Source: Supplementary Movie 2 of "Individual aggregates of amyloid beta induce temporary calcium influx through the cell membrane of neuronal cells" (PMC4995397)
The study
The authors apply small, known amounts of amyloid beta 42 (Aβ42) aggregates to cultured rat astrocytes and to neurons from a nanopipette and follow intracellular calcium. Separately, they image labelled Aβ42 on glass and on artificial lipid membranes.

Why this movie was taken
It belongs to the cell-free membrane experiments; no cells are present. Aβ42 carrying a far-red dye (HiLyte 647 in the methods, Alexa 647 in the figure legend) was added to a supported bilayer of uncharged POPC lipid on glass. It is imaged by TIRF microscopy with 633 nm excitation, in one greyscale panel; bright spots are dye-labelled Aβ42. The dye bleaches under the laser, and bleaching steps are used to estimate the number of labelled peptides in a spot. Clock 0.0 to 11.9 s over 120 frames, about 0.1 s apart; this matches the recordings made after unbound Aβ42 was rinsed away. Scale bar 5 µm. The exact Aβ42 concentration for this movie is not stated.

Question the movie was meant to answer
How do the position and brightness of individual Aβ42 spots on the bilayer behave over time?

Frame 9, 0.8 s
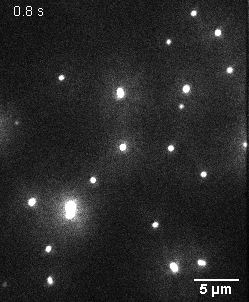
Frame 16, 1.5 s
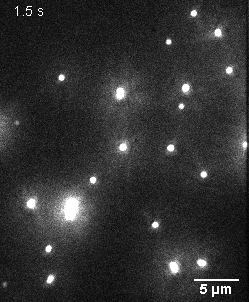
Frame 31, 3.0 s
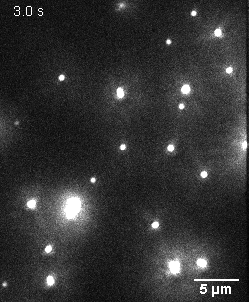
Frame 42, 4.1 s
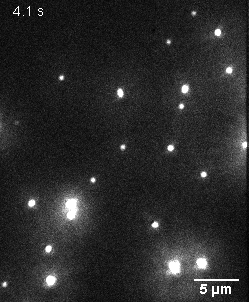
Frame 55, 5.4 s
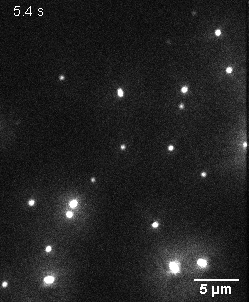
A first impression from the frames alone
The mobile member stays on one side of its partner, so its confinement zone is off-centre. Frames: in every sampled frame where the two parts are resolved, the mobile one lies above or above-right of the fixed one, never below and never clearly to the left. Inference: a simple flexible tether fixed to the partner should sweep all directions. A one-sided sector fits better with a separate anchor or small membrane corral roughly 1 µm from the partner, or a stiff fibril hinged on it. The occasional overlap would then be contact at the edge of the zone rather than return to the anchor.

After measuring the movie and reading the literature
Mobile amyloid spot keeps to an off-centre ring
On an artificial membrane, the moving half of one pair of amyloid spots kept to a thin ring-like track about 0.6 µm across, centred about 0.95 µm from its still partner, and in all 56 measurable frames it lay on the same side of that partner.

This is one pair in one movie, followed for 5.6 s. The cause of its confinement could not be tested: there is no lipid channel, no AFM and no repeat.

The first reader's observation holds. In 56 of 56 measurable frames (65-120) the mobile spot lies 48.5-89.6 degrees from its partner, never below or to the left, at 0.56-1.28 µm. Test spots placed below the partner were recovered, so the absence is real for those frames. Frames 9-36 are saturated and say nothing. The reported overlap is blur and saturation; in measurable frames the spots are always resolved.

The track adds a shape. Positions follow a ring of radius 0.305 µm centred 0.944 µm from the partner; 1 of 56 falls well inside, in a smeared frame. The ring recurs in unclipped frames and in a second fit. It predicts held-out positions better than two blobs or a filled ellipse (53.1 against 26.9 and 24.9), and 1 of 1,200 filled-disc simulations looked as ring-like.

Some measurements go against a simple circle. Only 2 of 56 positions lie in its right-hand quarter, and two jumps go directly between top and bottom. The one-frame MSD exceeds that of all ring simulations. Partly clipped frames 37-64 scatter more and do not give the same circle alone. 'Ring-like, possibly C-shaped' is the safe wording.

So the interpretation is partly supported. A constraint separate from the partner is likely (about 80%). A filled corral and a rigid fibril hinged on the partner are both disfavoured. A bilayer rim, or a stiff arm pinned at a dark point, would both give a ring, and neither was tested. Directed rotation was not found.

Only 1 of 4 mobile spots shows this; two make small filled clouds and one is a turning two-part body. No claim is made about Aβ42 in general.

The source reports only that the majority of spots do not move. Fig. 8, the one figure of this experiment, shows the pair without comment; its Supplementary Information was not available. The nearest outside paper opened, PMC5064453, images 300-578 nm holes made by another aggregating protein, without tracking. Left as new is the ring-like track itself; eight limited searches found none for amyloid. Next: raw frames, the lipid-dye channel at this site, and AFM.

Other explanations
1. Flexible tether to the bright partner: should pass around it; 0 of 56 below or left, and injected spots there were recovered. 4%. Unmeasured in saturated frames 9-36.
2. Stiff fibril hinged on the partner: needs constant distance; found 0.56-1.28 µm. 4%. A jointed arm with a second pinned point counts as a separate anchor.
3. Filled corral or soft trap beside the partner: place fits, shape does not. 1 of 1,200 filled-disc runs was as ring-like; filled ellipse loses by 28 log units held-out. 7%.
4. Hopping between upper and lower blobs: 0 of 500 two-blob and 0 of 500 three-blob simulations gave the ring's CV; two blobs lose by 26 log units held-out. But positions do cluster there, and 2 direct upper-lower jumps occur. Ten of the 13 middle frames lie on the left arc at the ring radius and 1 inside. Curved arcs not excluded, 10%.
5. Fit or saturation artefact: ring persists in unclipped frames and a second fit. 3%.
6. Stage vibration: fixed neighbours do not move. Excluded.
7. Driven rotation: mean 3.9 degrees per frame against rms 59. Not shown.
8. Chance neighbours: partner unrelated to the ring. Not excluded; compatible with the best explanation. The partner itself scatters 0.3-0.4 px, more than other fixed spots (about 0.1 px), unexplained.

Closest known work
PMC4995397 (opened, source): same field; reports immobility of the majority only. New here: the track of one mobile spot.
PMC5064453 (opened passages), nearest outside paper: Cyt2Aa2 toxin aggregates on POPC:cholesterol bilayers, AFM holes up to 300 and 578 nm. Same size scale; different protein, static, no particle tracking. New here: movement on a ring-like track of that size, for Aβ42; that it is a hole is not shown.
PMC12735085 (opened passages): Pep-1 prefers POPC patch edges and forms annular rims with POPS; static AFM, different peptide.
PMC7060040, PMC8490153 (search openings only): confined or tracked membrane proteins; no Aβ ring seen there.
Published single-molecule Aβ studies on supported membranes are recalled but did not surface, so that comparison is untested.

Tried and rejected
First crop missed the pair and was redone. Circle fit of frames 43-64 alone gave R 0.47 and another centre; frames 37-64 also failed to give the same circle; both are clipped, not used, and count as non-confirmation. Two-Gaussian fits of the other mobile spots shared one preferred direction, suggesting optical or clipping bias, so are not evidence. The centroid ring at (50,279) is clear in frames 1-60 (CV 0.18) but not 61-120 (CV 0.43), so no second ring is claimed. A 0.08 µm ring would give CV 0.14 if positions were independent, so the two filled clouds are a fair but imperfect control (motion blur and clipping not included). Flux against partner distance (r -0.34) is confounded by bleaching.

